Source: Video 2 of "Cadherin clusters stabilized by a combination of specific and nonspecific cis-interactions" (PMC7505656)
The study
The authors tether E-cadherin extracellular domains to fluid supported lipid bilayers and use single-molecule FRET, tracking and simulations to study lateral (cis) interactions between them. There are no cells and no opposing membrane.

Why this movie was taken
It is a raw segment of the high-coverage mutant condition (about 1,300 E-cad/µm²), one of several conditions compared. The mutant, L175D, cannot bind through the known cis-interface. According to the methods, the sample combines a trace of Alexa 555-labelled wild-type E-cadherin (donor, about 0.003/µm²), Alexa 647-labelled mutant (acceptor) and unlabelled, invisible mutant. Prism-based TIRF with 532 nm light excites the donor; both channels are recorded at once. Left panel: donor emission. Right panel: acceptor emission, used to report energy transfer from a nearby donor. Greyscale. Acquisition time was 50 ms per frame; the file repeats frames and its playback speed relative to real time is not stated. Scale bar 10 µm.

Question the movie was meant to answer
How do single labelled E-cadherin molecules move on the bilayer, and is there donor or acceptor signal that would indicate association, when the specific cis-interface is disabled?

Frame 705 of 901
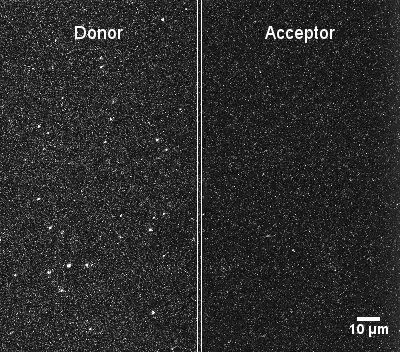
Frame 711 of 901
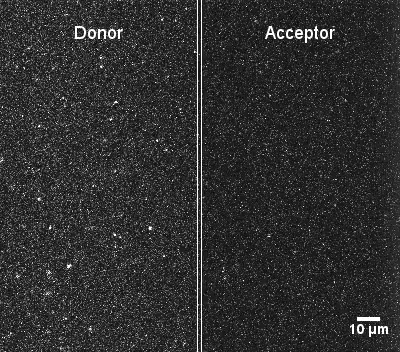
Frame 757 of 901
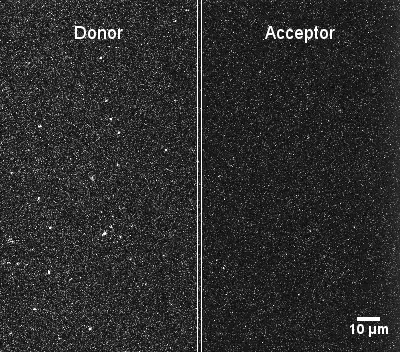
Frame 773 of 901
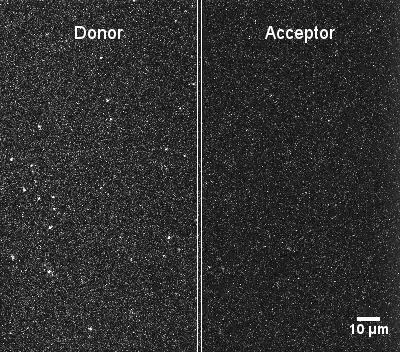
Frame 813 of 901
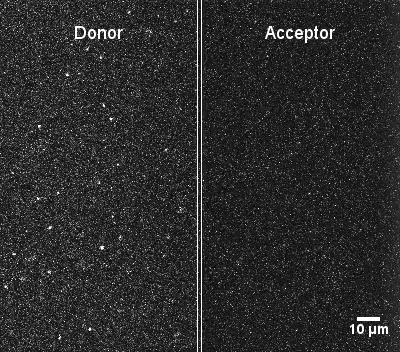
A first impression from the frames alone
A slowly moving wild-type donor carries acceptor signal with it although the specific cis interface is disabled. Seen: from about frame 707 one donor can be followed to the end, moving in steps of micrometres or less over several micrometres. Acceptor signal of about 0.2-0.4 of its brightness moves with it, against roughly 0.1 for leakage from ordinary donors. Known: FRET needs the dyes within about 10 nm, and L175D disables the known cis contact. Inference: this could be a mobile wild-type/mutant complex held by nonspecific contacts. It moves, so a fixed acceptor or a pinned contaminant cannot explain it. It is a single molecule, and a mobile two-colour emitter remains possible.

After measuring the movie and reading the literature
Fast two-colour spot, probably not a protein complex
One bright spot really does carry unusually strong red signal for about six seconds, and about one in eight moving objects in that clip look like it, but it moves faster than a membrane lipid and its colour shows no clear change, so it is poor evidence for clustered cadherins.

The decisive tests, direct acceptor excitation and a donor-only sample at mutant coverage, cannot be run on these files, so the cause of the signal is untested.

What is seen is real. A donor near the lower-left edge can be followed from frame 707 to 901 in fragments whose acceptor/donor ratios are 0.33-0.37, against a common value near 0.08. Displaced control positions read near zero. One molecule throughout is inferred, because fragments overlap beside a second spot.

Two parts of the first description change. The spot is not slow: its two longest fragments give D of 5.7 um2/s, and simulated molecules moving at the lipid value of 1.75 never matched it in 3,000 runs. Nor is it alone: after merging fragments, 21 of 160 mobile objects exceed 0.3 in this clip, against 2/185, 3/297 and 0/83 in the other two-channel clips.

Does this show association? The paper's mutant complexes are donor-dark, diffuse at 0.44 um2/s, and have no plotted dwell beyond about 2.7 s. Mutant cadherin at any coverage diffuses like one lipid. This candidate is donor-bright, outruns lipids and lasts about 6.5 s. Labelled mutant was about 1 in 8,000 proteins, so a labelled partner retained for seconds is improbable (inference). The ratio behaves as a property of each object (odd/even correlation 0.95); 0 of 24 high-ratio tracks dropped to leakage, but only 45% of injected losses were detectable.

Several results go the other way. High-ratio tracks have dimmer donors, as FRET predicts. As a class they are not significantly faster. The authors saw contaminants only in the donor channel and negligible bleed-through. One track elsewhere rose in ratio as its donor dimmed. High ratios become rarer from left to right, which neither a complex nor a contaminant explains.

I favour a mobile emitter with redder or broader emission (about 60%), then a permanently two-coloured object (15%), a labile nonspecific complex (12%) and residual optics (10%). Fluorescent impurities mistaken for target molecules are known (PMC6210800). The intermediate class is not mentioned in what I read of the source, but with one clip per condition it cannot be tied to the mutation. This track should not be used as evidence for nonspecific cis association.

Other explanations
1. Partial FRET in a mobile wild-type/mutant complex with nonspecific contacts (about 12%). For: co-motion; 21/160 objects in the mutant clip v 5/565 in the other three; dimmer donors in the class. Against: candidate speed, duration, no clear switching, bright donor (about 90 in the last fragment), rare labelled partners.
2. Stable donor-acceptor pair or protein carrying both dyes (about 15%). For: steady ratio. Against: separate labelled stocks; no acceptor-loss step with donor recovery seen; speed above one lipid.
3. Field-dependent leakage, registration error or saturation (about 10%). For: fraction above 0.25 falls left to right, 0.33, 0.23, 0.17, 0.00; saturated donor pixels. Against: ratios from 0.03 to 0.4 coexist at x<40; misregistration lowers the ratio; donors above 85 show fewer high ratios (0.11 v 0.31 for donors below 70); 14/126 objects away from the edge.
4. Chance overlap with an unrelated acceptor spot (under 1%): displaced control near zero over 98 kept frames.
5. Linking jumps between neighbouring spots inflating speed: possible, since a second donor is near at 783-825; the two longest fragments lie mostly outside that interval and are still fast.

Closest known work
PMC7505656 (source, opened): same sample and the general claim of nonspecific mutant association; its associated state is donor-dark, slower and short. Left over: a donor-bright, fast, steady two-colour class in one clip.
PMC6210800 (opened, passages; nearest for the explanation): fluorescent impurities misidentified as target and separated by spectrum; differs in being localization microscopy, not a bilayer FRET movie.
PMC10024700 (opened, passages): cadherin-23 lateral clustering by weak nonspecific contacts without cis dimers; different protein, no single-molecule two-colour track in the passages read.
PMC9916991 (search abstract only): red-emissive Cy5 isomer; different dye.
PMC6121742 (search abstract only): multi-laboratory FRET benchmark.

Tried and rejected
Chance overlap: rejected. Misregistration: rejected. Purely positional leakage: rejected, gradient remains. Slow motion: rejected for the candidate. Whole high-ratio class faster: not established. Repeated frames: none seen among kept frames (frame differences roughly constant). Counting tracks as molecules: replaced by merged objects because the candidate alone supplied several tracks.
Acceptor loss with donor recovery: none in 24 high-ratio tracks, 45% power. Elsewhere, one track fell 0.29 to 0.08 with donor unchanged (79 to 80), and one rose 0.10 to 0.39 with donor 73 to 60, which is FRET-like or a link between two molecules. In the intermediate wild-type clip one track rose 0.09 to 0.40 with donor 88 to 71, so switching is detectable.
Donor-acceptor anticorrelation in high-ratio tracks: absent (mean +0.16), but shared brightness changes bias it upward.

